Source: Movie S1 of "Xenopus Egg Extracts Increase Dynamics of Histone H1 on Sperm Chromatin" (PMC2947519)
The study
The authors add recombinant linker histone H1 to demembranated Xenopus sperm nuclei, either in simple buffer or in metaphase-arrested egg extract, with or without the import chaperone RanBP7, and compare how H1 associates with the chromatin.

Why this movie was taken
It is the buffer condition of a photobleaching (FRAP) experiment. A sperm nucleus is in buffer with ATP and an energy mix but no egg cytoplasm. Green is somatic H1A fused to GFP (1 µM in the matching figure), marking H1 on the sperm chromatin. The caption mentions no RanBP7, so it is presumably absent. Single panel, confocal, 60X oil objective. In the methods, a circle 1–2 µm across is bleached for 3 s with the 488 nm laser at full power. Elapsed time is 30 s over 100 frames, so about 0.3 s per frame (the methods print 300 ns, probably meaning ms). No clock or scale bar is printed.

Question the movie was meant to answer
Does H1A-GFP fluorescence in the bleached region change over time in buffer, and if so, how fast and by how much?

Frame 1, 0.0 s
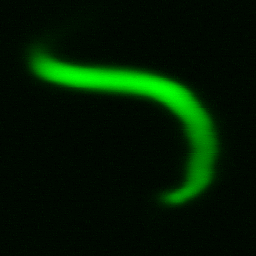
The system is a single demembranated Xenopus sperm nucleus with no envelope, so added linker histone H1A-GFP can reach the DNA directly. From other work, this chromatin keeps H3 and H4 but is poor in H2A/H2B, with sperm-specific basic proteins helping to compact it. H1 normally binds where DNA enters and leaves the nucleosome, through its globular domain, while its lysine-rich tail neutralises linker DNA. In living nuclei most H1 exchanges within seconds to minutes. Bleaching will ask whether that happens here without egg cytoplasm: bleached H1 must leave and fluorescent H1 replace it, from solution or neighbouring chromatin, for signal to return.

At present the nucleus is still a slender, curved rod, as expected without the egg factors, such as nucleoplasmin, that remodel and swell sperm chromatin. H1A-GFP coats its whole length while the surrounding buffer is almost dark, so H1 is strongly concentrated on chromatin; that shows accumulation, not how tightly it is held. Signal is weaker from the outer bend to one tip. This could mean less bound H1, chromatin lying out of focus, or earlier light exposure. No sharply bounded bleached spot is evident, so I take this as probably the pre-bleach state.

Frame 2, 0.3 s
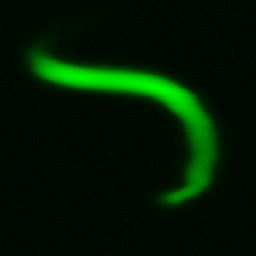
H1A-GFP keeps essentially the same distribution on the chromatin over this 0.3 s: it coats the whole rod, the outer bend stays the weakest stretch, and no new bleached spot has appeared. The bright arm is about 3-4% dimmer and the bend about 2%. A loss this small, shared along the rod, is more likely imaging bleaching or scan-to-scan fluctuation than H1 leaving.

The nucleus does not swell. Its outline shifts by a pixel or two around the bend in a wave that repeats along the scan lines, which looks more like vibration or scan jitter than bending of the chromatin. Such shifts can change local brightness without any H1 exchange.

The weak stretch neither fills in nor sharpens. If it were already a bleached zone, which its gradual edges leave uncertain, there would be no detectable recovery yet, but 0.3 s is too short to judge binding. My pre-bleach reading therefore remains provisional.

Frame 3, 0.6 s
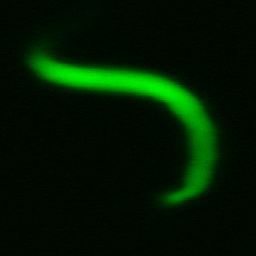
H1A-GFP shows no detectable redistribution on the chromatin over this interval. The outer bend is still dimmest, with no refilling from the brighter chromatin beside it or from the nearly dark buffer. The bright arm has now lost about 5% of its signal over two scans and the bend about 4%. A loss shared by both looks like imaging bleaching of bound H1A-GFP; it gives no sign of H1 moving from the arm into the bend.

The gradient along the rod has no sharp border, so it still looks like a pre-bleach pattern rather than a laser-cut zone. Uneven H1 loading could produce it, and so could focus: the bend is broader as well as dimmer than the arm, as expected if it lies partly out of the focal plane. A very faint strand continues beyond the bright end of the nucleus. It is probably chromatin running out of focus, though a sperm remnant that binds H1 is possible. The rod does not swell.

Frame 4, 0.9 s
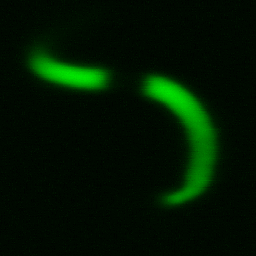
The bleach has now happened: H1A-GFP across the full width of the bright arm has lost all but about 3.5% of its fluorescence. The laser destroys the GFP chromophore, so the H1 and DNA are probably still there but invisible. The two bright stretches keep their alignment, so the rod is probably not cut. The 3 s bleach cannot fit into this 0.3 s step, so the label probably omits it.

The borders of the dark zone are graded, roughly twice as gradual as the rod's own sides. Laser light spilling beyond the aimed circle could do this, and so could short-range H1 movement during the bleach. Yet bright H1A-GFP persists close by, so H1 did not run freely along the chromatin through the beam. The nearly empty zone also shows no large, rapidly refilling pool. The chromatin flanking the gap dims by about 6-9% while the bend hardly changes, which fits stray bleaching light.

This confirms that earlier frames were pre-bleach; the dim bend is not this experiment's bleach spot, but uneven loading, focus or earlier exposure.

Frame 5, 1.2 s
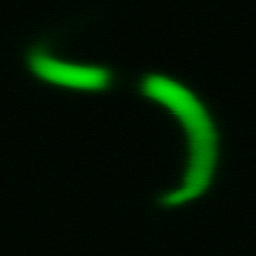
H1A-GFP has barely returned to the bleached chromatin in the first 0.3 s after the bleach. The gap rises only from about 3.5% to 4% of its pre-bleach signal, close to the detection limit, and its borders have not visibly moved inward.

Free H1A-GFP should cross a zone 1–2 µm wide in buffer within tens of milliseconds, so diffusion across the gap alone would not cause this delay. More probably, H1 is held on the DNA by its globular domain and its positively charged tail, and few molecules let go in this time. The nearly dark buffer also suggests a small free pool, so scarce replacements could slow refilling too. In living nuclei much H1 takes seconds or longer to exchange, so slow and truly immobile H1 cannot yet be told apart.

The bend and thin tip shift slightly, but so do the gap's borders, in step along the scan lines. This is vibration of the sample or scan rather than flexing of the chromatin, and it is too small to hide recovery.

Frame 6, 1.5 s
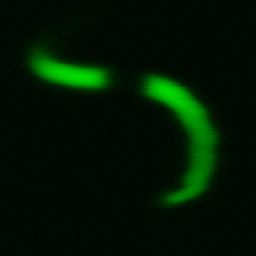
H1A-GFP shows only a trace of return to the bleached chromatin, now about 0.6 s after the first post-bleach view. The gap has gained roughly half a per cent of its pre-bleach signal and remains near 4%. A very small, loosely held H1 pool could do this, but so could GFP itself: after strong bleaching some GFP recovers from a temporary dark state within seconds, which can mimic a fast FRAP component (PMC4169462).

If most H1 stayed bound for only about a second and fluorescent replacements were plentiful, nearly half the lost signal should be back by now. Most H1 is therefore probably held for longer, although a shortage of free H1A-GFP could give the same delay.

The outer bend looks rippled, but the rest of the rod is displaced in step with it, line by line, so this is vibration rather than chromatin bending. The H1A-GFP signal stays with the rod and leaves no trail in the buffer, consistent with bound H1.

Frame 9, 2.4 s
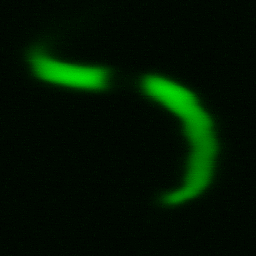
H1A-GFP still has hardly refilled the bleached chromatin, now about 1.5 s after the first post-bleach view. The gap has gained a little under 1% of its pre-bleach signal in all and stands at about 4%. Both borders hold their position apart from tiny shared shifts, so labelled H1 is not visibly spreading along the rod. With plentiful fluorescent replacements, H1 that stayed bound for about 5 s on average would already have restored roughly a quarter of the signal. Most H1 is therefore probably held longer than that, unless free H1A-GFP is too scarce to fill vacated sites. The trace that did return could be a tiny loose pool or GFP leaving a temporary dark state.

The apparent kink between the arm and the outer bend is mainly line-by-line vibration shared by the whole rod, so it tells us nothing about chromatin stiffness. The two arms flanking the gap stay aligned throughout, which supports intact, unlabelled-looking chromatin bridging it. The rod does not swell, so buffer with ATP alone is not visibly decondensing it on this timescale.

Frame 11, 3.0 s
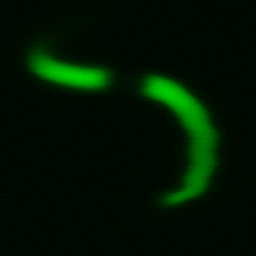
H1A-GFP has stopped gaining in the bleached chromatin: about 2.1 s after the first post-bleach view the gap stands at about 4% of its pre-bleach signal, no measurably higher than 0.6 s earlier. The small rise after the bleach is therefore a brief, minor component, either a few loosely held H1 molecules or GFP returning from a temporary dark state, and not the start of a steady refill. An average binding time of 5 s, with plentiful fluorescent replacements, would by now have restored about a third of the lost signal, so the case for longer-held H1 strengthens slightly. A shortage of free H1A-GFP remains the main alternative.

The kink beside the outer bend disappears and the turn near the thin tip looks sharper, but these are different phases of the same rapid vibration that displaces the whole rod line by line. The chromatin itself shows no bending, damage or remodelling, and the bright-to-dim H1A-GFP gradient keeps its place along it.

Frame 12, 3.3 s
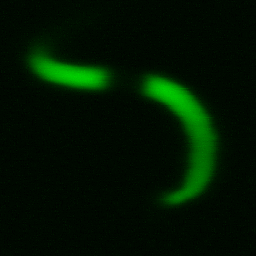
H1A-GFP still shows no measurable further return to the bleached chromatin, now about 2.4 s after the first post-bleach view. The gap stays at about 4% of its pre-bleach signal, with much the same borders. Because the bleach was almost complete, even a modest return should stand out: with plentiful fluorescent replacements, H1 bound for 10 s on average would have restored about a fifth of the lost signal. Most H1 is therefore probably held for around 10 s or longer, unless scarce free H1A-GFP limits refilling.

The bend and the turn near the thin tip look smoother in this scan because the vibration is momentarily weaker, not because the chromatin has relaxed. The bright-to-dim H1A-GFP gradient stays in place along the rod, with no sign of H1 spreading along it.

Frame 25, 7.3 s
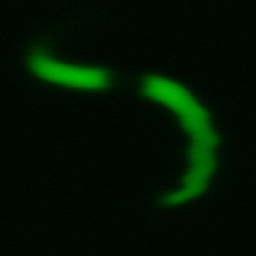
H1A-GFP still has not refilled the bleached chromatin, now about 6.4 s after the first post-bleach view. The gap stays at about 4% of its pre-bleach signal, and its borders have crept inward only slightly relative to the fading flanks, narrowing the gap by about 4%. With plentiful fluorescent replacements, H1 bound for 10 s on average would have restored nearly half the lost signal, and even 20 s about a quarter. Most H1 is therefore probably held for well over 20 s, unless free H1A-GFP is scarce.

Since 3.3 s the bright arm has dimmed by about 16% and the bend by about 10%, while neither the gap nor the buffer has brightened. That argues against much H1 moving from the flanks into the gap. Imaging bleaching of GFP is the likelier cause, though slow H1 loss into a large volume of buffer is not excluded.

The nucleus does not swell or visibly move. The strong waviness of the bend in this scan is vibration shared by the whole rod, so the chromatin is neither fraying nor swaying on its own.

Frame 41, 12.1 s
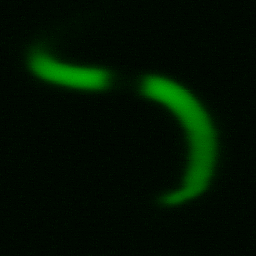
H1A-GFP still has not refilled the bleached chromatin, now about 11 s after the first post-bleach view. The gap stays at about 4% of its pre-bleach signal. Its borders, measured against the flanks, have moved inward a little from both sides, so the gap is about 6% narrower than just after the bleach. Short-range H1 exchange across the borders could do this, or slower fading of GFP molecules that survived the bleach there. With plentiful fluorescent replacements, H1 bound for 20 s on average would have restored about two-fifths of the signal, and even 60 s about a sixth. Most H1 therefore probably stays for around a minute or longer, unless free H1A-GFP is scarce or released H1 is quickly recaptured by nearby DNA. Buffer lacks the egg proteins that might compete for H1's positively charged tail or shield it, which could favour such retention.

The arm has dimmed by a further 14% and the bend by about 9%, along their length rather than mainly beside the gap, which fits imaging bleaching better than H1 draining into it. The bend's contour is smooth in this scan because the vibration is weak. The nucleus has not swollen.

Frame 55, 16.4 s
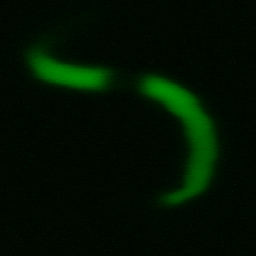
H1A-GFP still has not refilled the bleached chromatin, now about 15.5 s after the first post-bleach view. The core of the gap stays at about 4% of its pre-bleach signal, and its borders remain close to where they were, about 7% closer together than just after the bleach. With plentiful fluorescent replacements, H1 bound for 20 s on average would have restored about half the lost signal, and even 60 s nearly a quarter. Stable retention for at least a minute therefore becomes more likely for most H1, but these times assume a single exchange rate and enough free H1A-GFP; scarce replacements or rapid recapture nearby could still hide faster unbinding.

Both unbleached stretches are dimmer again by about 7-8%, with no matching gain in the gap, so imaging bleaching remains the likeliest cause. The bend looks smooth in one scan and kinked in the next, but this is vibration shared by the whole rod, not movement of the compact chromatin. The rod does not swell and shows no sign of H1A-GFP mixing along its length.

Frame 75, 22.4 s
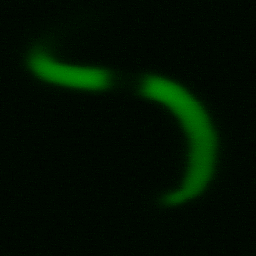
H1A-GFP still has not refilled the bleached chromatin, now about 21.5 s after the first post-bleach view. The core of the gap stays at about 4% of its pre-bleach signal. Its borders have continued a slow inward creep and softened slightly, leaving the gap about 8% narrower than at first. With plentiful fluorescent replacements, H1 bound for 20 s on average would have restored about two-thirds of the lost signal, and even 60 s nearly a third. Most H1 is therefore probably held for longer than a minute, unless replacements are scarce or released H1 is recaptured nearby.

The arm has dimmed by another 14% and the bend by about 9%, without the gap core or buffer brightening, so imaging bleaching remains the likeliest cause. It would dim any incoming H1A-GFP too. The steady gap beside fading flanks therefore leaves room for a few per cent of slow exchange, or for residual light that does not bleach, but not for a large recovery.

The nucleus remains a slender, unswollen rod, and its smooth contour here only reflects weak vibration. ATP in buffer has thus not visibly loosened the chromatin or mobilised much of its H1.

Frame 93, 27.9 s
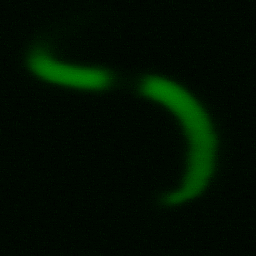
H1A-GFP still has not refilled the bleached chromatin, about 27 s after the first post-bleach view. The core of the gap stays at about 4% of its pre-bleach signal, while its borders have crept in until the gap is about 10% narrower than at first. With plentiful fluorescent replacements, H1 bound for 60 s on average would have restored over a third of the lost signal, and even 120 s about a fifth. Most H1 is therefore probably held for minutes, unless free H1A-GFP is scarce or released H1 is recaptured nearby. For comparison, the main mobile fraction of H1-GFP in mouse cell nuclei half-recovers in about 16-26 s (PMC4810752).

Both unbleached stretches are about 10% dimmer, with no gain in the gap core or buffer, again fitting imaging bleaching.

The bend ripples and smooths between scans, but the gap's borders, the far end and the tip oscillate with it. Vibration of the sample or scanner explains this, so it says nothing about chromatin mechanics. The rod remains compact and unswollen.

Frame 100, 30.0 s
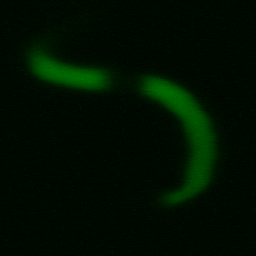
H1A-GFP ends the movie with almost no return to the bleached chromatin, about 29 s after the first post-bleach view. The core of the gap holds about 4% of its pre-bleach signal, against about 3.5% straight after the bleach. The borders have moved in slightly from both sides, making the gap about a tenth narrower, so a little labelled H1 may have exchanged over short distances, or GFP there has faded more slowly.

For this nucleus, then, recovery in buffer is close to zero over half a minute. Imaging has cut the arm's signal to about 45% of its first post-bleach level, so incoming H1A-GFP would fade too. Even so, an average binding time of 120 s with plentiful replacements should have left roughly 10% of the pre-bleach signal in the gap on top of the residue, and 300 s about 4%; less than 1% appeared, nearly all within the first second or so. Strictly, the movie shows very slow net replacement. Tight binding to exposed DNA and nucleosomes, without egg proteins to compete for or chaperone H1, is the likeliest cause, but scarce free H1A-GFP or local recapture could contribute.

The rod stays unswollen. Its H1A-GFP gradient is shallower than just after the bleach, because the bend kept about 57% of its signal. The ripples along the bend are vibration.

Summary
Linker histone H1A-GFP coats a demembranated Xenopus sperm nucleus, which stays a slender, compact rod in buffer with ATP. H1 normally holds DNA at the nucleosome through its globular domain and positively charged tail. From 0 to 0.6 s H1A-GFP covers the whole rod, weaker around the bend. By 0.9 s the laser has destroyed about 96% of the GFP signal across part of the bright arm; DNA and H1 probably remain there, unlit. Through 30 s the gap persists between fluorescent flanks, so little bleached H1 is replaced.

The core of the gap rises from about 3.5% to just over 4% of its pre-bleach signal within about a second, then stays flat. Meanwhile the arm fades to about 45% and the bend to about 57% of their first post-bleach signal, probably mostly through imaging bleaching, so the arm-to-bend gradient becomes shallower. Measured against the fading flanks, the gap's borders creep inward from both sides and soften, narrowing the gap by about a tenth. The repeated kinks and ripples in the bend are a rapid vibration shared by the whole rod, not flexing of the chromatin, and the rod does not swell.

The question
H1A-GFP recovers very little in buffer: less than 1% of the pre-bleach signal over about 29 s without correction. Dividing by the fading arm gives a rise from about 4% to 10%, so recovery is at most about 6%, and less if the residual light in the gap does not bleach. There is no fast or large recovery and no half-time can be measured. Even allowing for imaging bleaching, a single population bound for 120 s or 300 s, with plentiful replacements, would have refilled the gap visibly more than this. Binding for several minutes or longer is therefore likely for most H1, but scarce free H1, suggested by the dark buffer, or local recapture could also slow replacement. This movie alone cannot show what extract or RanBP7 changes. In the companion extract movies, with and without added RanBP7, a spot bleached to about 20% refills to nearly 90% of its pre-bleach level relative to unbleached chromatin in the same time, so GFP damage or the bleaching method does not by itself prevent recovery.

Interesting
1. The gap gains slightly less than 1% of its pre-bleach signal in the first second or so, and no more afterwards. A tiny pool of loosely held H1 might exchange quickly, or GFP might return from a temporary dark state, a known source of false fast recovery (PMC4169462). High confidence in the rise, low in its cause. Repeat the bleach on chemically fixed nuclei, where H1 cannot exchange.

2. The gap narrows slowly from both sides while its core stays flat. H1 might hop between neighbouring sites and be recaptured before it travels far. Alternatively, GFP molecules that survived the bleach at the borders may be harder to bleach. Moderate confidence in the narrowing, low in its cause. Compare fixed nuclei, lower imaging doses and several minutes of recording.

3. H1A-GFP is uneven along the nucleus before the bleach, and the dim middle of the bend later fades less than either the bright arm or the thin lower end. Fading therefore does not simply follow H1 loading, which weakens the idea that heavily loaded chromatin releases H1. The bend is also broader than the arm, so part of it may lie out of focus. Moderate confidence in the pattern, low in its biology. Compare H1-to-DNA ratios in z-stacks, at different laser doses.

